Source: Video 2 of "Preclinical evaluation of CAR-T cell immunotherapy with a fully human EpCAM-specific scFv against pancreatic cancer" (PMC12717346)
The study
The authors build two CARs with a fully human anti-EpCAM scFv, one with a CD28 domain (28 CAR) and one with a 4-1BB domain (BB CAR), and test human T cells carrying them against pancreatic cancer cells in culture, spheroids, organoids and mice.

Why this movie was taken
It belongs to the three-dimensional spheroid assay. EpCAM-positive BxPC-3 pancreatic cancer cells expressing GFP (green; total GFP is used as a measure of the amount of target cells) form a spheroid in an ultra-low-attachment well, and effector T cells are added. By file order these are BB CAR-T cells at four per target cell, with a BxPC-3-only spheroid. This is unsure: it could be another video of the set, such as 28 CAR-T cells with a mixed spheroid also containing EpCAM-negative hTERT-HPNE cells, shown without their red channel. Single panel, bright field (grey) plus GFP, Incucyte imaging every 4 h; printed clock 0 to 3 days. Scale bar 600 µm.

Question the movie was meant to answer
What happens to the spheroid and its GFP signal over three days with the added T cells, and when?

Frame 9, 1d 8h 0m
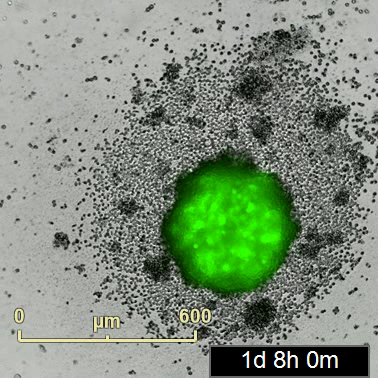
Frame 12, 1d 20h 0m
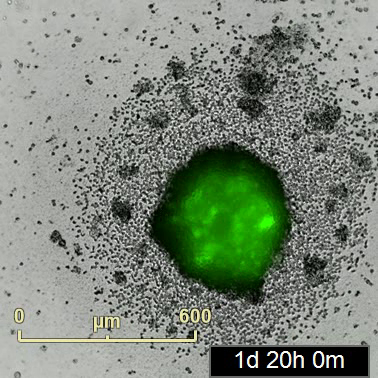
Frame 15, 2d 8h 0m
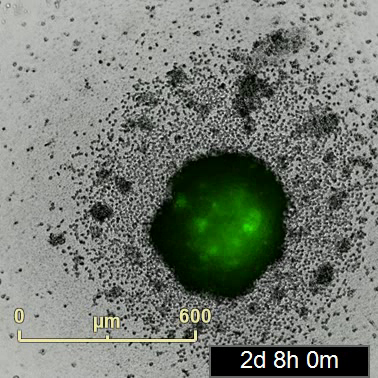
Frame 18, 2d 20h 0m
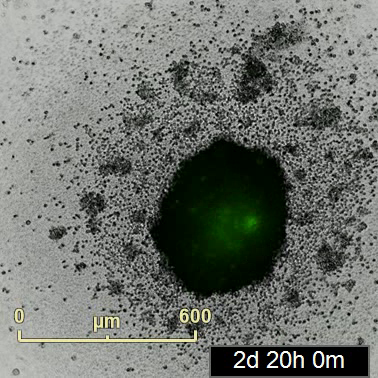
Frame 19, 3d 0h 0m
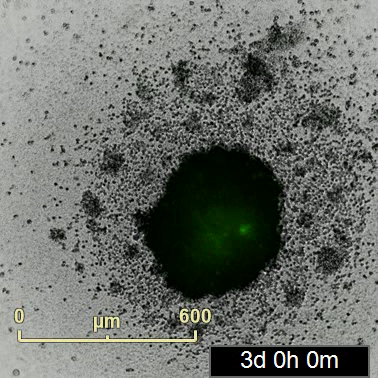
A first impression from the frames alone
The last GFP-retaining cancer cells come from an off-centre island that began near the surface. Seen: a bright patch lies near this flank by 1d 8h to 1d 12h, is among the brightest at 1d 16h, and stays close to the margin through 2d 0h. It outlasts nearly all other GFP, including the geometric centre, and shrinks to one small point at 3d. The same flank carried a GFP-rich pointed bulge at 1d 0h, which may be the same cells. Simple outside-in killing predicts the last survivors at the centre. Inference: this group may have low EpCAM, resist perforin or death-receptor killing, be wrapped by EpCAM-negative cells, or be sealed dying cells that have not been cleared. An island close to the T cells that survives about 1.5 days is a candidate for local escape.

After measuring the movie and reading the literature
Last glowing cancer spot is not one survivor
In one ball of cancer cells mixed with cells that the engineered T cells cannot recognise, the last green cancer-cell spot lies off-centre, but it could not be traced back to the bright patch seen earlier near the surface, so it is not evidence of one surviving group.

The claim under test was that the last GFP-positive cancer cells come from one off-centre island that began near the surface and may have escaped the T cells. The tests that could be run went against the single-island part.

A bright patch does lie on the right flank from 1d 12h to 2d 4h, 69-93 um inside the dark margin, and the strongest local GFP spot is on that side in 8 of 8 frames from 1d 20h to 3d. But that spot was chosen as the strongest each time. When the spheroid is registered with its red channel, 8 of 8 matched neighbouring spots carry over from 2d 4h to 2d 8h with a median step of 23 um. The island does not: it would need a 50 um inward step, and the later spot has no precursor at its back-projected place. The earlier bulge is not linked either. The simplest reading is that an outer group fades and a deeper-lying spot, in projection, becomes the brightest. A real 50 um movement is less likely but not excluded.

Nor is the final position remarkable. At 3d the spot lies at 0.36 of the mean radius, more central than most random points in a projected ball.

The useful discovery is the composition. MOESM12 shows the same well with its red channel (background correlation at least 0.988): this is a mixed spheroid holding EpCAM-negative HPNE cells, and the dark lobe opposite the island is red. The dark mass is thus a poor reference for the centre of the target cells; the GFP domain is itself shifted by 29-39 um from 2d. The spot remains off-centre within that domain, so GFP loss is uneven. Why is untested. A thin red rim does not explain it significantly, and the island's own sector is not thin-rimmed.

In the other killing well, MOESM3, the strongest spot changes place, and is central at 2d 0h. Wells without visible killing keep their GFP.

The paper plots whole-well GFP, reports slower killing in mixed spheroids, and shows a faint late spot in Fig. 3D without comment. Outside-in CAR-T infiltration is already described in PMC12839577.

Seen: uneven, inward GFP loss and an off-centre last spot, in one well. Untested: depth, T-cell access, EpCAM level, viability. Nothing shows escape; the spot is fading.

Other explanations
1. One surviving island that moved inward (about 20%). For: same side in frames 9-19, angle -1 to -17 degrees. Against: 50 um unmatched step, no precursor spot in frame 14.
2. Projection or depth effect (about 45% as a contributor, overlaps with the best explanation). For: single plane, opaque mass, a 30-52 um spot on a diffuse glow. Against: matched neighbours and the steady angle argue against large tumbling. Needs a z-stack; cannot be run.
3. Low-EpCAM or resistant cells, local escape (about 7%). For: slower relative fading. Against: absolute GFP falls and continuity fails. Needs EpCAM stain, death dye and regrowth; cannot be run.
4. Wrapping by EpCAM-negative cells (about 10%). For: HPNE cells are present and killing is slower in mixed spheroids. Against: at the spot red lies at only the 30th to 55th percentile of the mass in frames 10-19. RFP is saturated over about a third of the mass and depth is unknown.
5. Dead cells keeping GFP (about 15%). No death dye; cannot be run.
6. Display artefact (<5%): the spot also appears in MOESM12.

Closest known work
Nearest: PMC12839577 (opened by passage): B7-H3 CAR-T on spheroids; T cells at the periphery at 12 h, outer layers at 24 h, core at 48 h with falling tumour signal. Same outside-in sequence; single-target spheroids, no tracking of last spots in the passages read.
PMC12717346 (source, opened): same movie; whole-well loss only.
PMC11292204 (opened by passage): ovarian 3D models; death-receptor resistance and matrix exclusion of CAR-T. Mechanisms only.
PMC12520373 (opened by passage): NK killing of spheroids; death profile central in one line, at the edges in another. Spatial pattern varies; no islands tracked.
PMC9166723, PMC11137006: seen in listings only.
Left as new: only the detail that in one mixed spheroid the last GFP is off-centre and passes between spots.

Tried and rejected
One continuous island: failed at frames 14-15. Origin in the 1d 0h bulge: failed. Off-centre position as surprising in itself: not unusual against a random projected ball. Thin red rim as the reason for survival: not significant; the thin sectors at 1d 12h to 1d 20h are mainly below the island (-90 to -30 degrees), while its own sector is 134 and 120, near or above the average. My first report called the rim thin on the flank itself; that is withdrawn. Slower GFP loss on the right (0.43-0.48 retained against 0.26-0.28 on the left from 1d 4h to 2d 4h) fades later: 0.22 in the island's sector against 0.18-0.27 elsewhere from 1d 20h to 2d 20h. Matching to Fig. 3D: no clear match. A folder (other4) that I had not opened was touched only in the a check correlation check and supports no claim.

